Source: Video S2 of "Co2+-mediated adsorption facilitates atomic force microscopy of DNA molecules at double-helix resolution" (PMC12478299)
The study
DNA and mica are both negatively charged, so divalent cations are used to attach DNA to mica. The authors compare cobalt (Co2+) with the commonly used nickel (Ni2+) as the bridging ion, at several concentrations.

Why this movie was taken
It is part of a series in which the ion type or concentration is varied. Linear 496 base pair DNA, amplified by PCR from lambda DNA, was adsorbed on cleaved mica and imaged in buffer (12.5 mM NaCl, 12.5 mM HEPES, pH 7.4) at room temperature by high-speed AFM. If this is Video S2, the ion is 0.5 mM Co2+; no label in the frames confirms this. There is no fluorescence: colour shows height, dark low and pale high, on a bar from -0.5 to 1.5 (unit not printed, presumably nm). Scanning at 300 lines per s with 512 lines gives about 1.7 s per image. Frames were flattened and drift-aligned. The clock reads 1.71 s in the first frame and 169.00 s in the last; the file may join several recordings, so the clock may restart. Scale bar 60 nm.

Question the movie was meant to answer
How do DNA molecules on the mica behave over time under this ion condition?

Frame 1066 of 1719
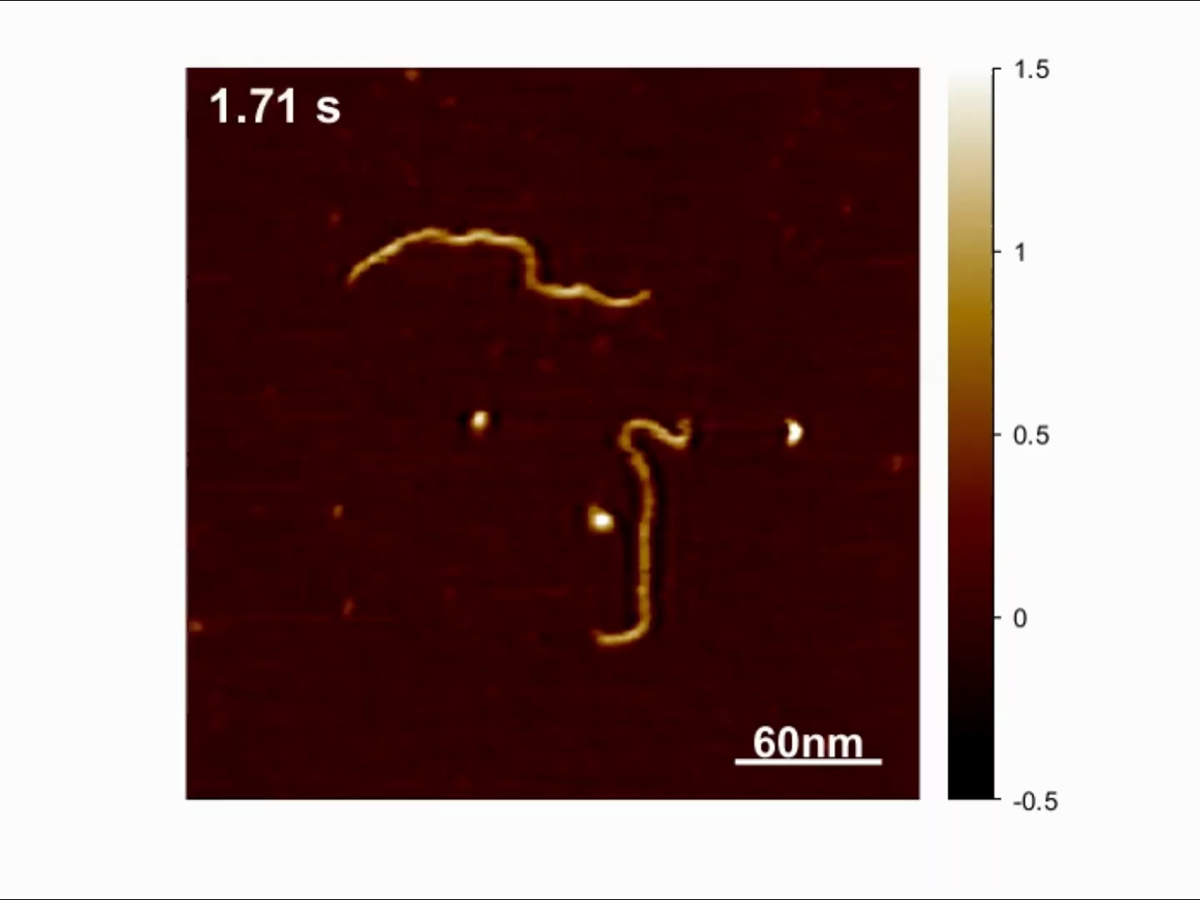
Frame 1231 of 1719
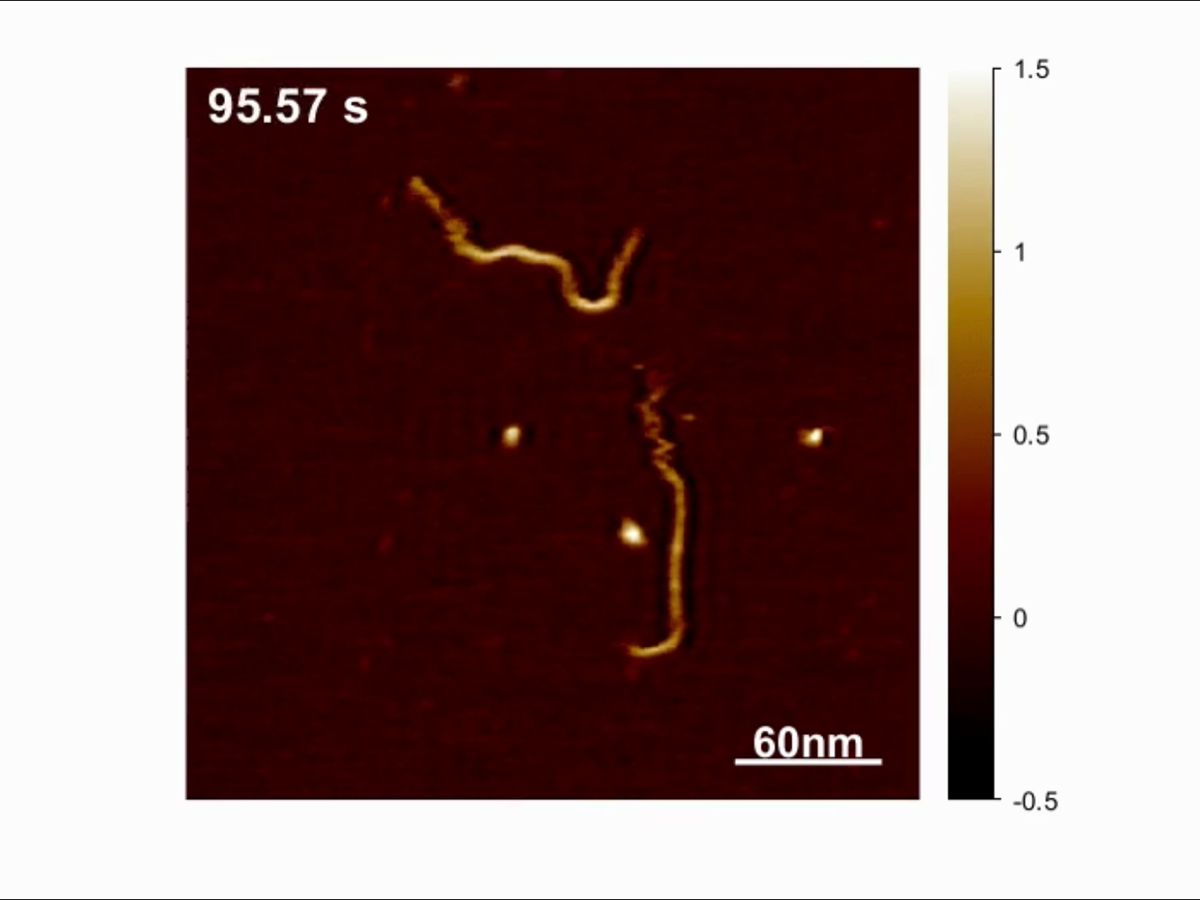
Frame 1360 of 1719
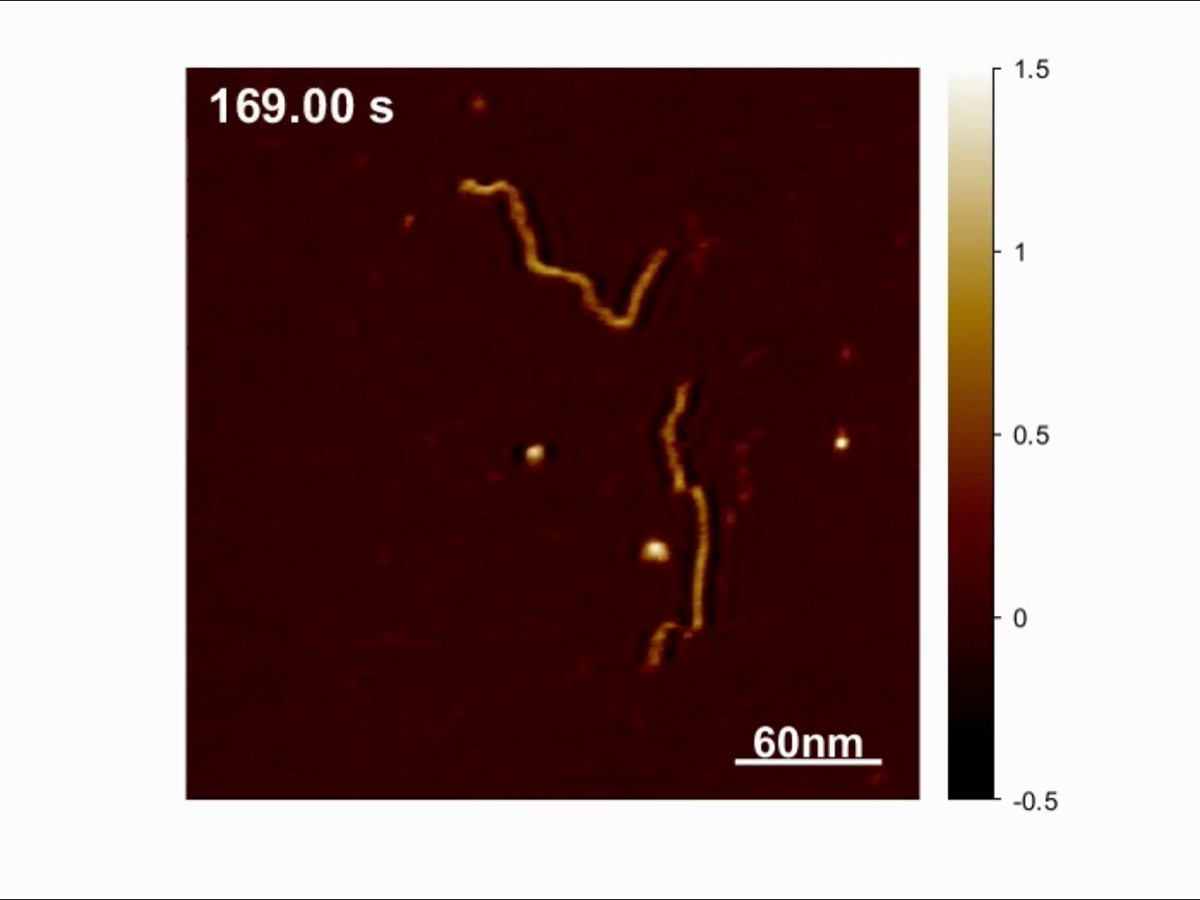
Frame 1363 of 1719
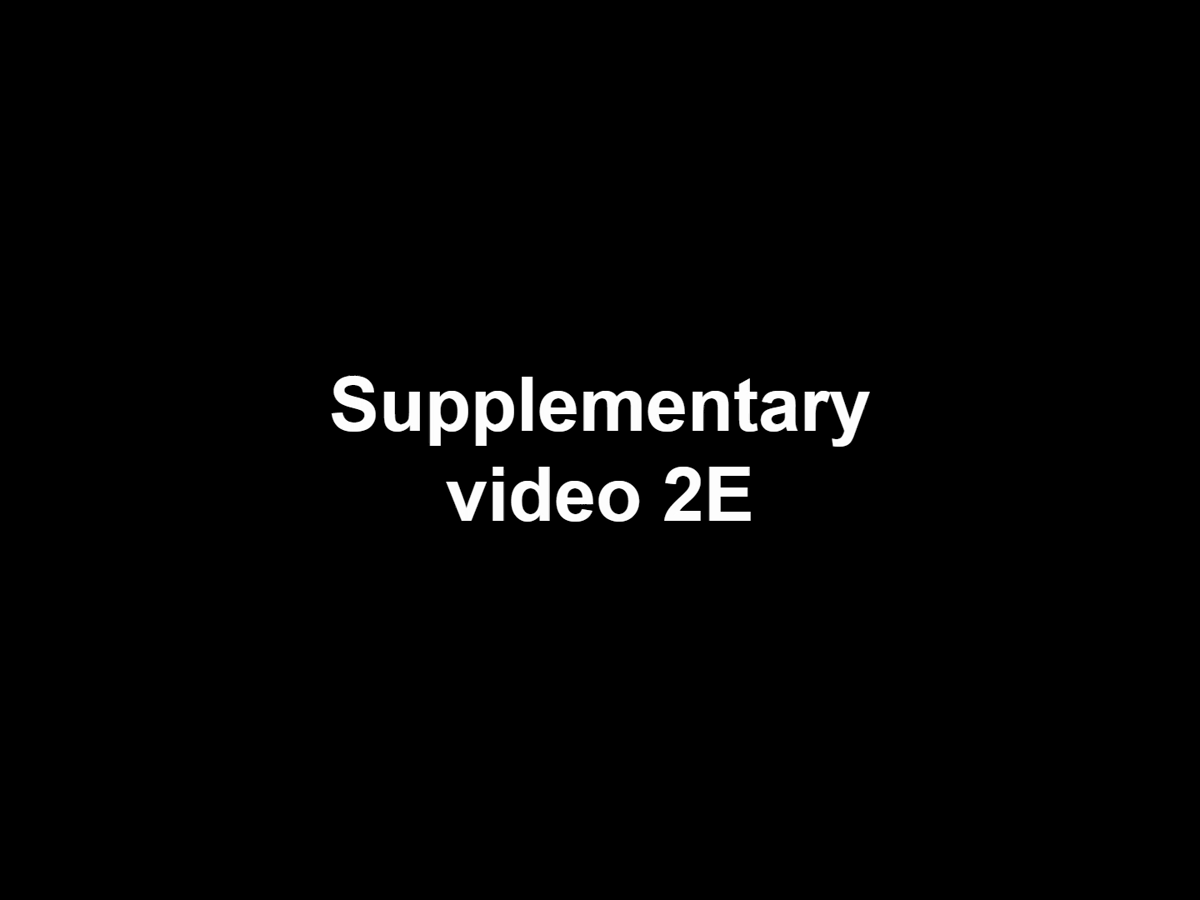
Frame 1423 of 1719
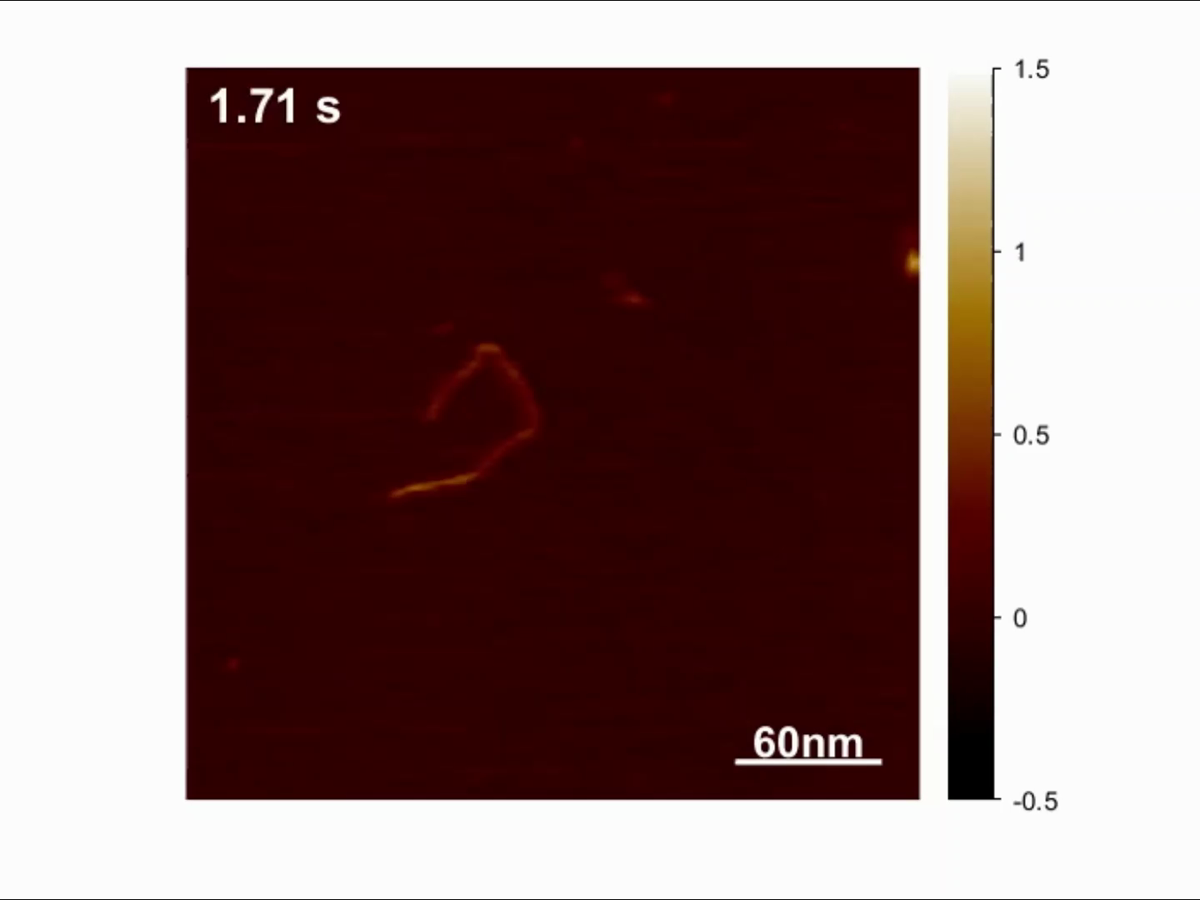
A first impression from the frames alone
A gentle bend sharpens into a sideways step in the duplex that looks the same in widely separated scans. Seen: at 97 and 118 s this place is a shallow bend, but at 140, 160 and 169 s the upper strand is offset sideways by roughly 5-8 nm and joins the stem through an abrupt, almost square jog. A jump between line passes should not give the same step at the same contour position in scans 20-30 s apart. Two near-right-angle turns within several nm are very costly for intact B-form duplex (established), so a kink, nick, local melting or a complete break with the ends left side by side are possible (inference). It sits at the edge of the stretch that moved earlier, where bending strain would concentrate. The notes describe the raised lower corner but not this step.

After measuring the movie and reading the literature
A DNA bend sharpens into a lasting step
In one DNA molecule, scanned again and again, a shallow S-bend tightened into an abrupt sideways step about 8 nm wide that was seen in 22 of the last 25 scans; whether the helix there is tightly bent, kinked, damaged or moved by the scanning tip is not settled.

The decisive tests, trace against retrace and nicked against intact DNA, cannot be run from this file, and the one shape test available did not support a square step. What follows is one site in one molecule.

In recording 2D (probably 0.5 mM cobalt) a linear DNA has a held, straight lower stem and a wandering upper arm. Where they meet lay a shallow S-bend. A steep crossing (at least 5 nm sideways within 3.3 nm) appears in 4 of 20 scans at 70-102 s, 6 of 14 at 104-126 s and 22 of 25 at 128-169 s. The late step is 7.85 +/- 0.64 nm wide and stays within 0.85 nm of one place relative to a bead. Most of the sideways offset was there before; the crossing became abrupt.

Could the scanner make it? A jump between lines, or two separate ends, would leave the middle at 0.13-0.18 in simulation; the measured middle is 0.53 on average and above that range in 25 of 25 late scans. Odd and even scans agree, late averages stay crisp, and the edge is no sharper than an ordinary DNA edge. Still, the jog lies along the fast-scan axis, slow-scan alternation is not stated, and the bead's outline alters during the recording, so a repeatable tip-driven snap keeps about 15%.

Kink, bend or break? The bridge is the lowest point on the path in 19 of 25 late scans, but the neighbouring stem dims too. Contour length is unchanged within scatter. The centreline bend sum rises only from 57 to 73 degrees and returns to 62, like synthetic 3-8 nm ramps (69-78) rather than a square jog (109). Two 60-degree bends would cost about 5-7 kT each over 4-6 nm, so intact duplex remains possible. I give a kink with local disruption or nick 40%, a tight intact S-bend 30%, a complete break 10%.

The exact step was found in 0 of 3 other movies sampled; s005 was not examined. Two showed something possibly related: a bend that became a low bridge (s003, presumably 0.25 mM cobalt) and a faint 27-32 nm thread joining two pieces (s004, presumably nickel). One molecule each; the link is inference.

The paper reports only mobility and, at 0.25 mM, tip-driven movement; Fig. 5 shows another molecule. Nearest known are kink/anti-kink pairs in static images in air (PMC8141082); solution AFM finds kinks negligible in gently imaged DNA. What is new is only that one paired bend was followed sharpening in liquid.

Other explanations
1) Tight S-bend of intact duplex, about 30%: for - bend angles match 3-8 nm ramps, softer scans recur, stem dims as well as the jog; against - bridge is the lowest point in 19 of 25 late scans. 2) Scan-synchronised snap of the mobile arm at its anchor, about 15%: for - the jog lies along the fast-scan axis and other late steps do too, no retrace; against - filled bridge 25 of 25, odd/even agreement (useful only if the slow scan alternates, which is not stated), ordinary edge width. 3) Complete break with ends side by side, about 10%: for - bright end-like tip of the upper arm with a small foot, near-gap scans 1288 (0.40) and 1300 (0.28); against - bridge filled above the separate-end simulation in all 25, contour not lengthened. Joint motion of the two parts (difference r = 0.51) is not diagnostic because each follows bead jitter more strongly (0.67, 0.76). 4) Tip change or other, about 5%: the bead's outline does alter during the recording, but the straight stem is not doubled.

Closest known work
Nearest: PMC8141082 (opened, passages): sharp kink/anti-kink pairs and melted sites in surface-trapped DNA under lateral stress. Same: paired opposite kinks and surface stress. Different: static, in air, on organic lamellae on graphite. What is left as new: one case of a paired bend sharpening scan by scan in liquid on mica. PMC7887228 (opened, passages): kinks and denaturation bubbles, thinner or disrupted in liquid AFM, but in supercoiled minicircles. PMC4267637 (opened, passages): solution AFM finds strong kinks statistically negligible, with force kept low to avoid dragging; speaks against spontaneous kinking. PMC7496922 (opened, passages): the HS-AFM tip disrupts biotin-streptavidin; supports tip work, not DNA kinking. PMC3834817, PMC3737528: search openings only.

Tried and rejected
Odd/even scan test: no difference. Line-jump and separate-end simulations: bridge too low to match. Edge-sharpness test for a one-line cut: not sharper than control. Joint motion: uninformative. Centreline bend angle: modest, non-monotonic change, does not support a square step. Contour growth: none resolved. First crop mis-indexed, redone.

